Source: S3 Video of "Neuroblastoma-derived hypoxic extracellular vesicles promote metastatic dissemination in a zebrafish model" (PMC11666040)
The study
The authors collect extracellular vesicles (EVs) released by human neuroblastoma cell lines (SK-N-DZ and IMR32) grown in normal (20%) or low (1.5%) oxygen, inject them into the circulation of living zebrafish embryos, and image how the EVs and host cells behave, using transgenic lines that mark different cell types.

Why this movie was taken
It belongs to the part on macrophages. Tg(mpeg1:mCherry) embryos, whose macrophages are red, were injected in the Duct of Cuvier at 48 hours post fertilization with EVs labelled with the green membrane dye DiO. Live confocal imaging, 25X, single panel; the faint grey background appears to be transmitted light (not stated). Scale bar 20 µm. 20 frames; no clock is printed, and the frame interval and time after injection are not given. The EV cell line, oxygen condition and exact region of the embryo are not stated for this movie.

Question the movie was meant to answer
Where are the green EVs relative to the red macrophages, and how do both behave over time?

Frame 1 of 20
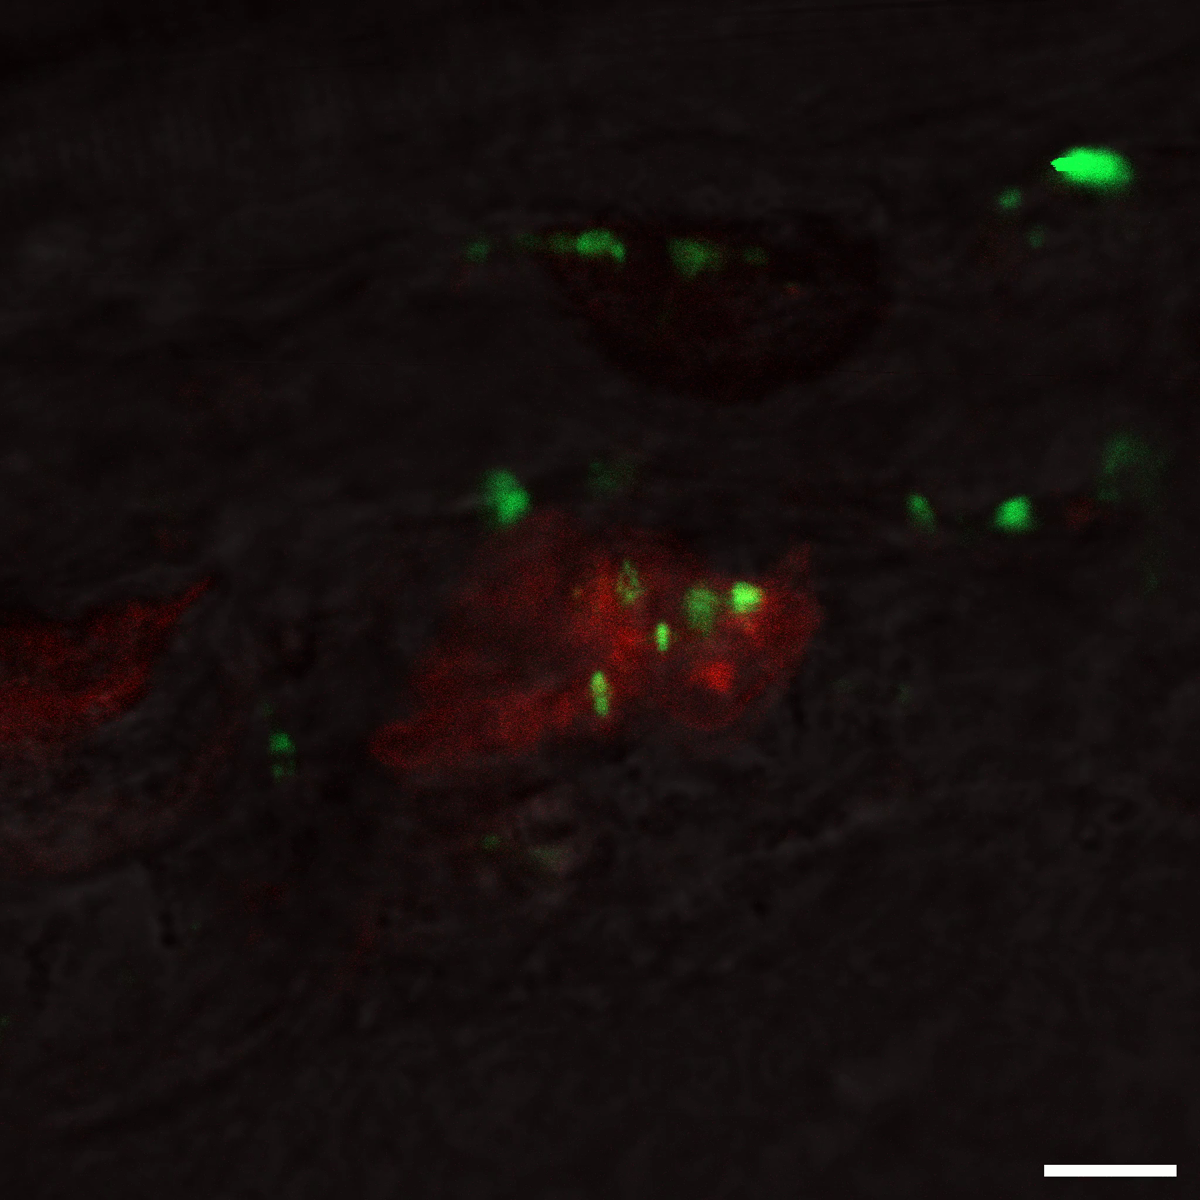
The macrophages here are the embryo's patrolling phagocytes, and by two days they work in and around the blood vessels, where they bind particles, engulf them and pass them through endosomes and phagosomes to acidic lysosomes. Cytoplasmic mCherry driven by mpeg1 fills these cells, and DiO marks the lipid of the injected tumour EVs. The experiment asks whether macrophages capture the EVs, and what becomes of cell and cargo.

Uptake appears to be under way already. The central macrophage, spread over more than 60 µm (or possibly two cells pressed together), has several DiO bodies within its outline. One is a hollow ring, as expected if dye lies in the membrane of a vacuole, while others are compact. Each is microns across, far larger than a single EV, so they are probably compartments packed with many EVs, although clumped EVs or dye aggregates could look similar. A single plane cannot exclude some lying above or below the cell.

Other EV clusters remain outside, one touching this macrophage's edge and some far from any macrophage, perhaps held by unlabelled endothelium. In the zebrafish caudal vein, scavenger endothelial cells share nanoparticle clearance with macrophages [PMC9665412]. More EVs line the flat side of a cell that blocks the transmitted light, so it is probably a pigment cell. A pointed cell nearby blocks the light as strongly, so its signal in the mCherry channel may be autofluorescence, or a macrophage pressed against it. A faint curved mCherry band beside it may be part of a second macrophage outside the focal plane.

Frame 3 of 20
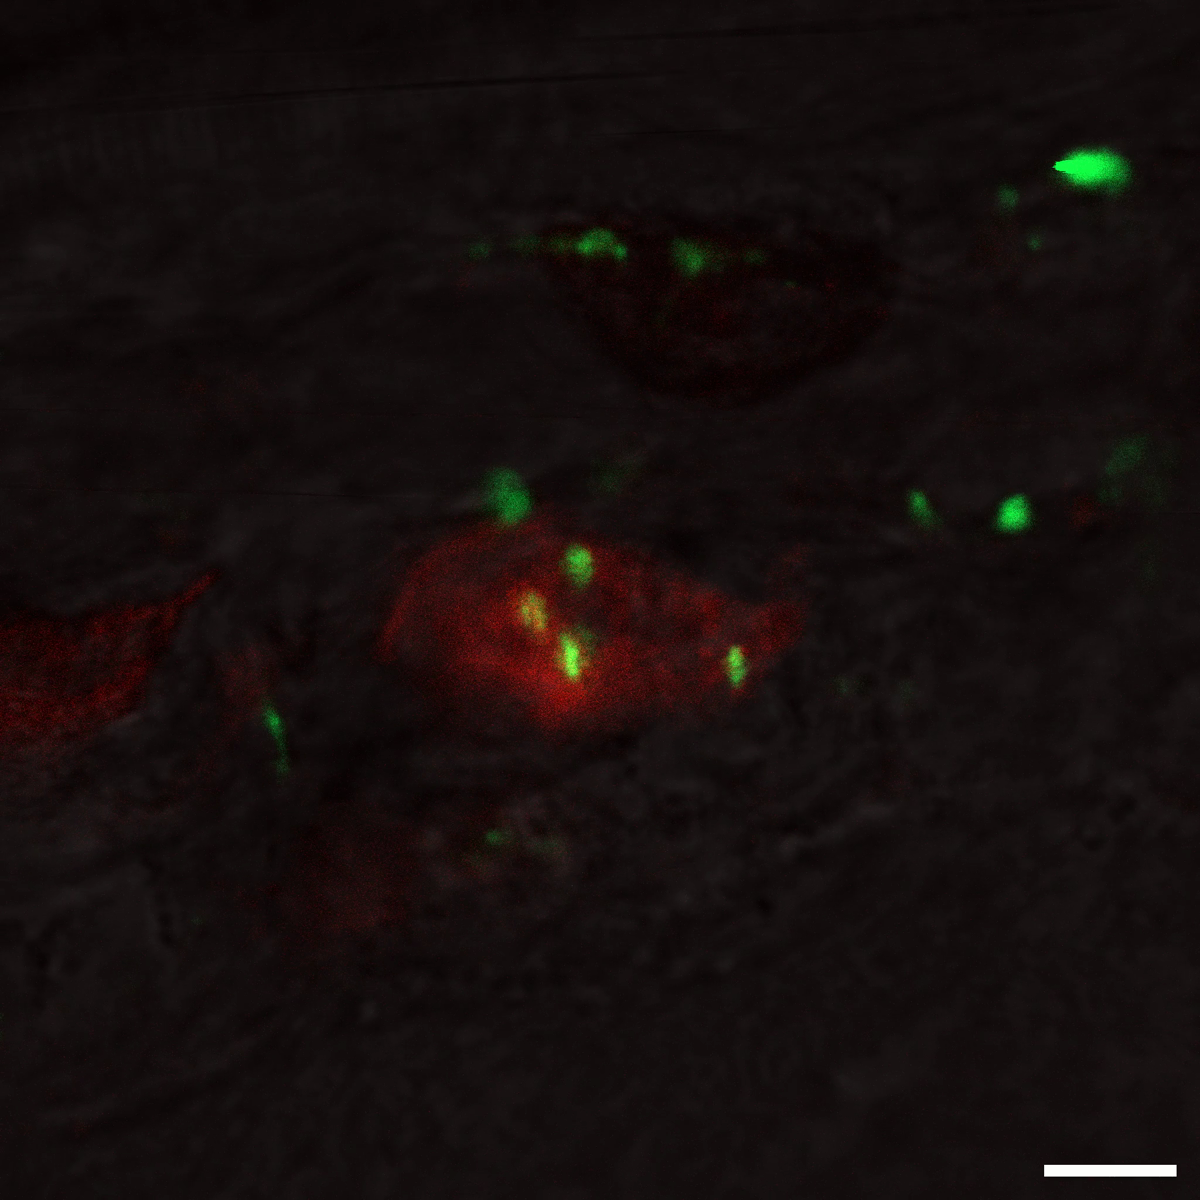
The central macrophage is carrying its EV cargo inside it, which strengthens the case for uptake. Its hollow DiO compartment shifts about 15 µm in steps towards the broad end of the cell, and other cargo moves the same way, while EV clusters outside stay almost fixed. Drift of the embryo would have moved both. Cytoplasmic flow as the cell remodels, and perhaps transport along microtubules, could drive this.

The same macrophage withdraws its lower lobe and pushes out a broad rounded edge, with brief curved mCherry folds midway that may be membrane ruffles. Two compact EV bodies come together and then appear as one elongated body, so the compartments may have docked or fused, or may simply overlap. Another near the tapered end probably moved into the focal plane.

The cluster touching the cell's edge is still not engulfed. Beside the pointed pigment cell, whose outline has not moved at all, a cluster stretches into a streak next to a brightening patch of mCherry. This is probably a process of a second macrophage, perhaps pulling on the EVs.

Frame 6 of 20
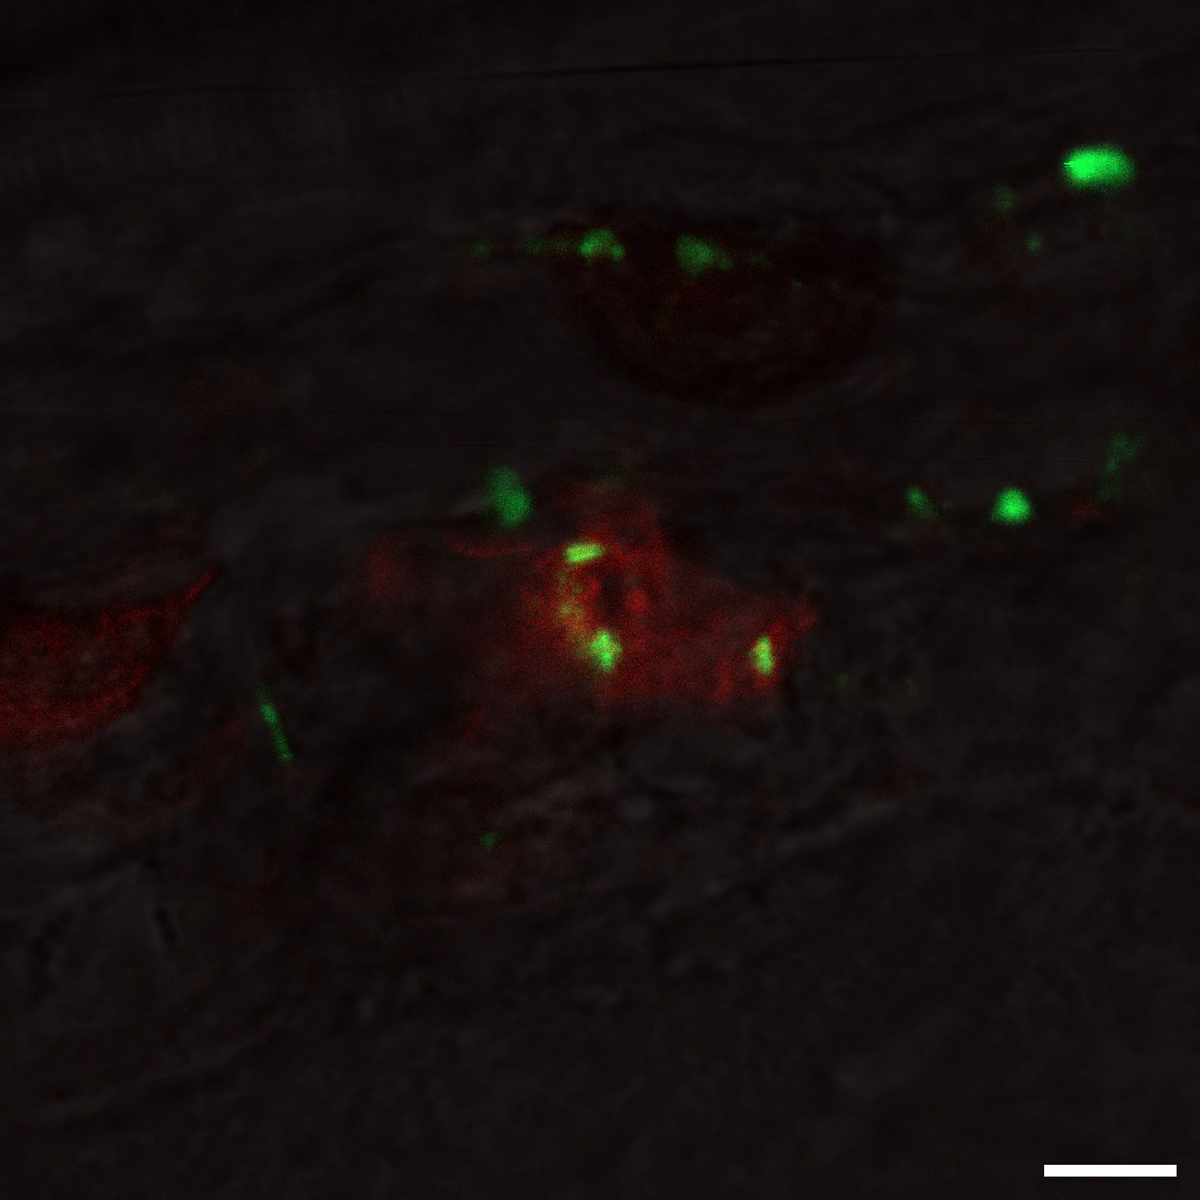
The central macrophage is reshaping again, pulling its broad end back toward the cell centre while keeping its EV cargo. That edge leaves the focal plane over about 15–20 µm, with only faint mCherry and a thin curved fold remaining, so retraction is likely, though part of the cell may simply have moved out of focus. The central cargo first drifts up to 5 µm further toward the broad end, then 5–7 µm back. The compartment near the tapered tip swings inward about 9 µm, then returns and ends slightly further out. In cultured macrophages, large phagosomes travel persistently toward the nucleus and mainly small ones move both ways [PMC5719076], so reversals of such large bodies fit cargo carried by a deforming cell better than steady delivery to one site.

DiO compartments now curve around a dark, mCherry-excluding space, probably a vacuole. One flattens into a bar, and the middle one breaks into small puncta, which could be membrane fission or tilt through the plane.

The cluster touching the cell stays put as the edge withdraws, so something else, perhaps endothelium, probably holds it. Beside the pointed pigment cell, a thin mCherry process reaches and slightly overlaps one end of the EV streak, then disappears from view. The streak stays behind at about the same length, so this contact did not remove it.

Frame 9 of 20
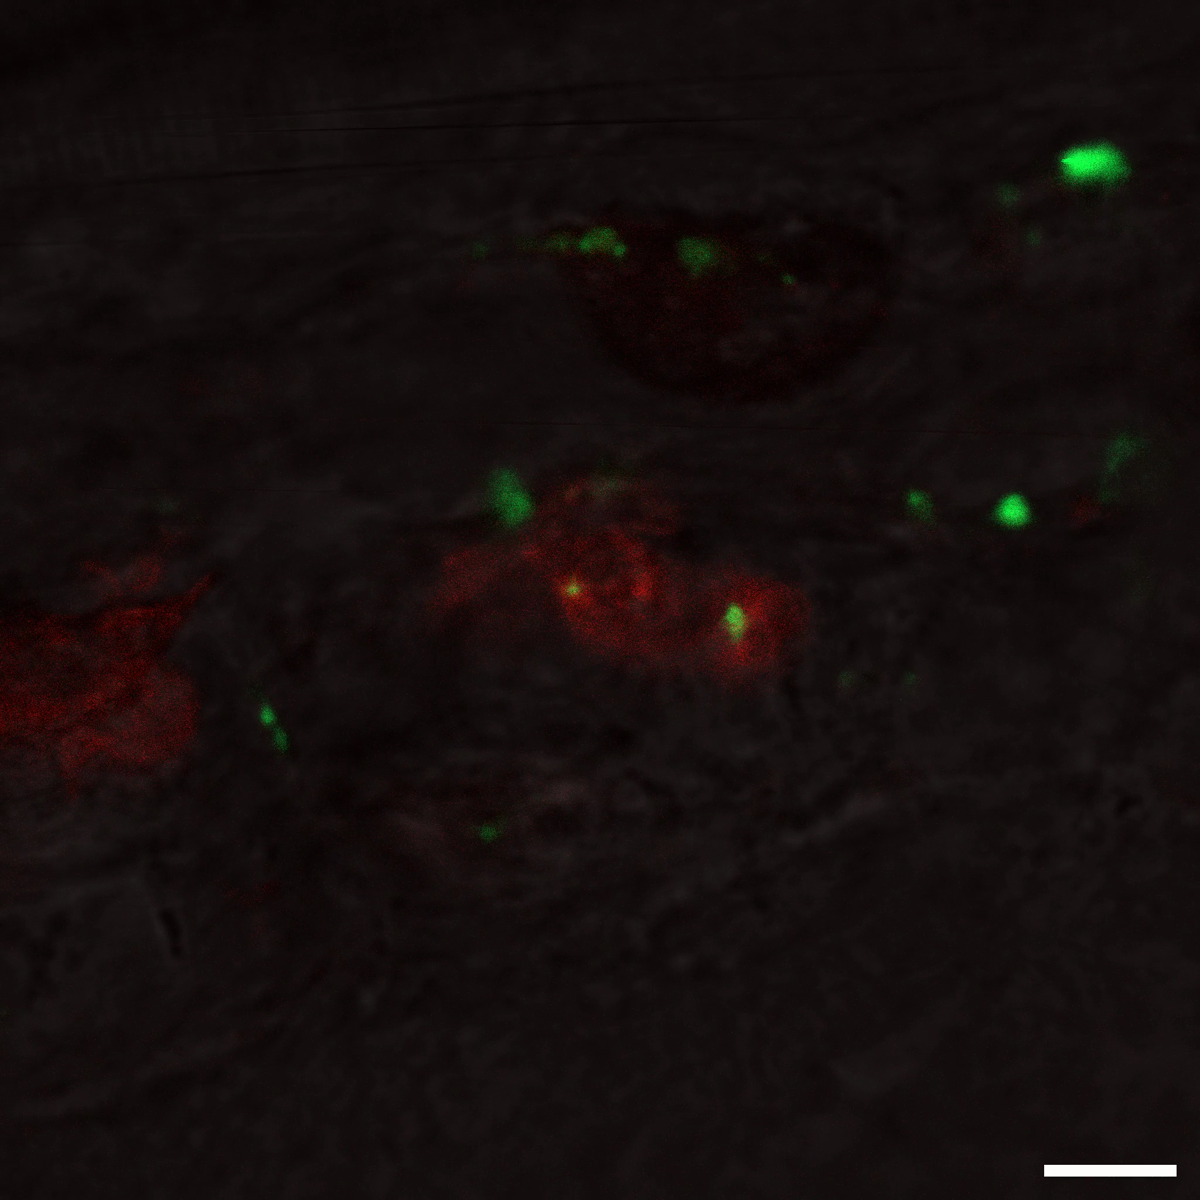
The central macrophage contracts into a compact body, and its area in the focal plane falls by about a quarter, so it is probably also sinking or rising out of the plane. Its pointed tip becomes blunt and its outline smooth. The EV compartment near that tip rides about 7 µm inward, as expected for cargo carried by a contracting cortex, probably powered by actomyosin. In the cell centre, the bar and scattered puncta give way to one bright DiO body with smaller ones beside it. The compartments may have clustered or fused, so the earlier breakup was probably not lasting fission.

By the end that bright body is abruptly gone from view, leaving a small punctum. Digestion should fade the dye more gradually, so it probably left the focal plane as the cell reshaped, though expulsion cannot be excluded. The macrophage also extends a faint new process beneath the EV cluster at its edge, yet the cluster does not move and is not taken in.

A second macrophage now shows itself by pushing rounded mCherry lobes out on both sides of the motionless pointed pigment cell, probably crawling over or behind it. One lobe heads toward the EV streak, which now resolves into two spots, but stops about 10 µm short, so no capture is visible.

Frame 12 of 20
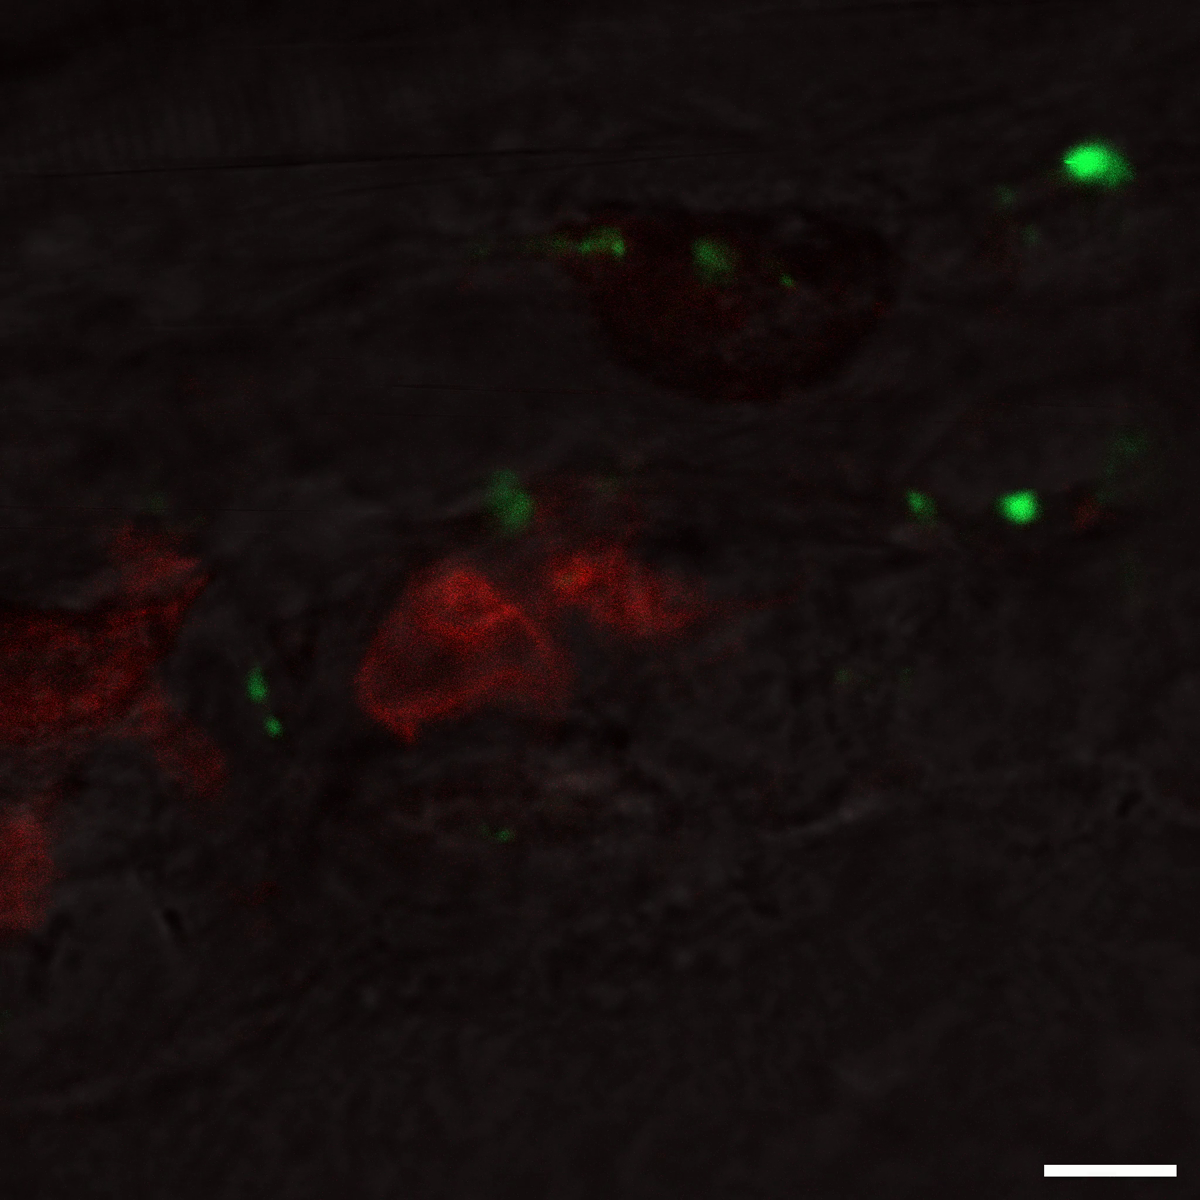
The central macrophage is moving its cytoplasm toward the pointed pigment cell and the second macrophage beside it. The faint process beneath the held EV cluster becomes a curved arm, then a broad lobe about 30 µm across, while the original body shrinks and leaves a faint thread behind, perhaps a retraction fibre. Actin-driven protrusion with rear contraction would explain this. However, a dark gap now separates lobe and body, so they may be two cells or one cell joined outside the plane.

The lobe's bright rim and fold surround a dimmer centre, suggesting a thin, folded sheet or a large vacuole. No DiO lies inside, so this is not visible EV uptake.

Both remaining DiO bodies disappear in the first step of this reshaping. Their simultaneous loss points to displacement from the focal plane rather than digestion.

The held cluster still does not move. The second macrophage replaces its rounded lobe with a narrower process, and the two EV spots, now slightly farther apart, lie between the macrophages with neither touching them. Below the pigment cell, another mCherry-filled cell or lobe, probably a third macrophage, moves into view.

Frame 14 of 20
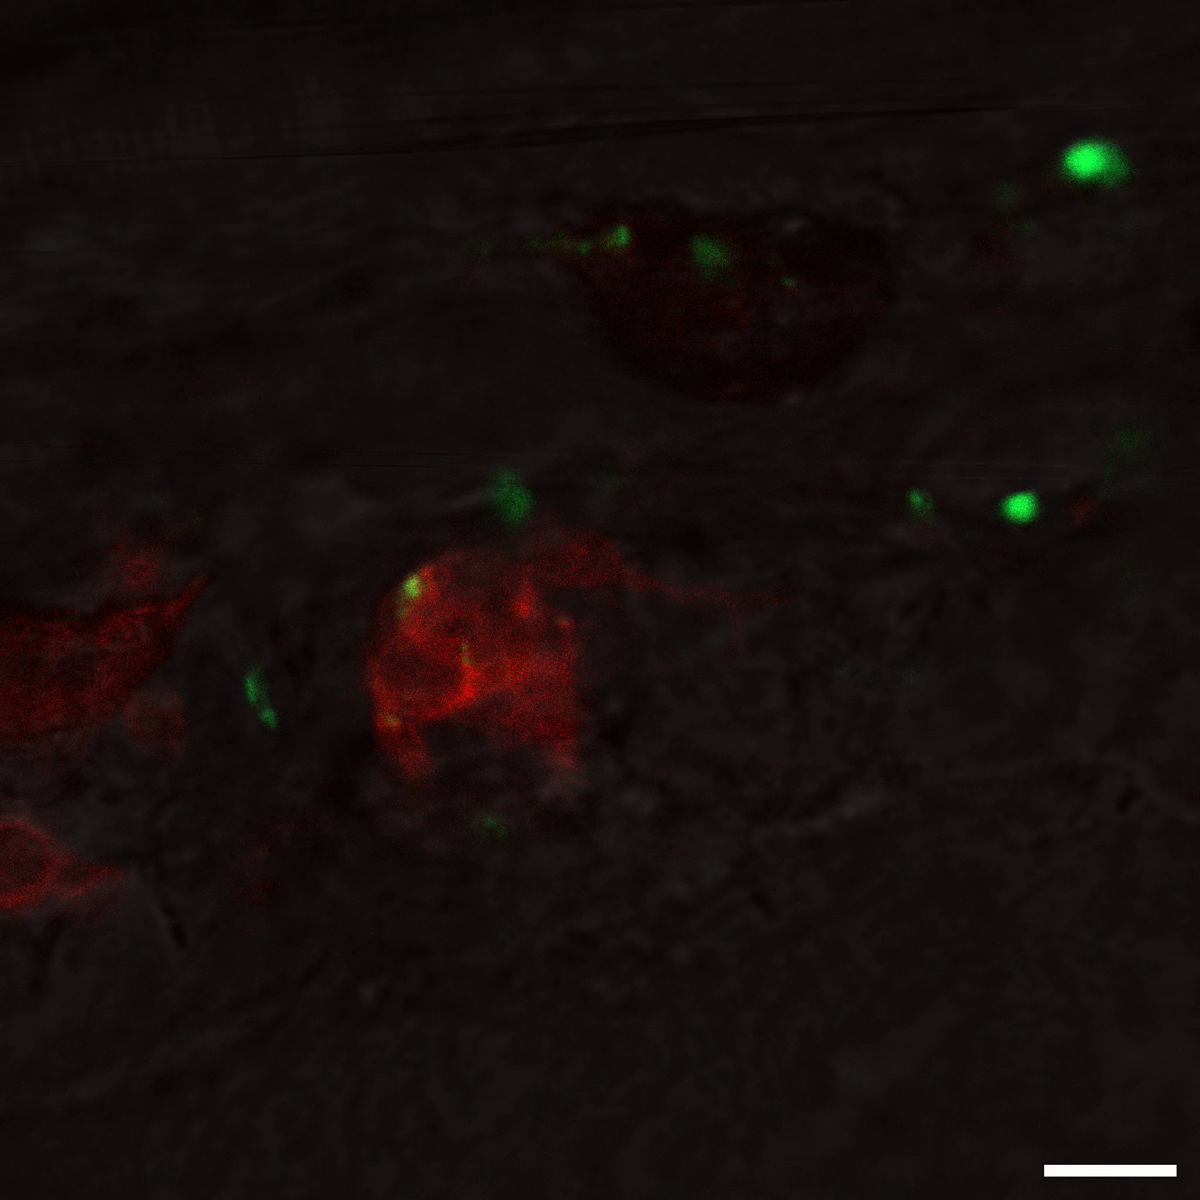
The central macrophage continues shifting its mass into the new lobe, and EV cargo comes back into view inside it. DiO appears first near the leading edge and cell centre, then the edge body brightens and fainter spots show at the lower margin and far side. No EV cluster in view was consumed, so this is most likely earlier cargo returning to the focal plane. That supports displacement over digestion or expulsion, though uptake outside the plane remains possible.

The gap between lobe and old body closes while the body thins into a trailing arm, making one migrating cell more likely than two. Two blunt arms now extend around an mCherry-free space towards a faint EV punctum. This could be an open phagocytic cup, but nothing is enclosed, and the arms may simply straddle tissue or a vacuole.

The held cluster stays put. The second macrophage, beside the pigment cell, withdraws its lower process, yet the two EV spots form a streak again, weakening the idea that a process was pulling them. The third macrophage, below it, extends a pointed process.

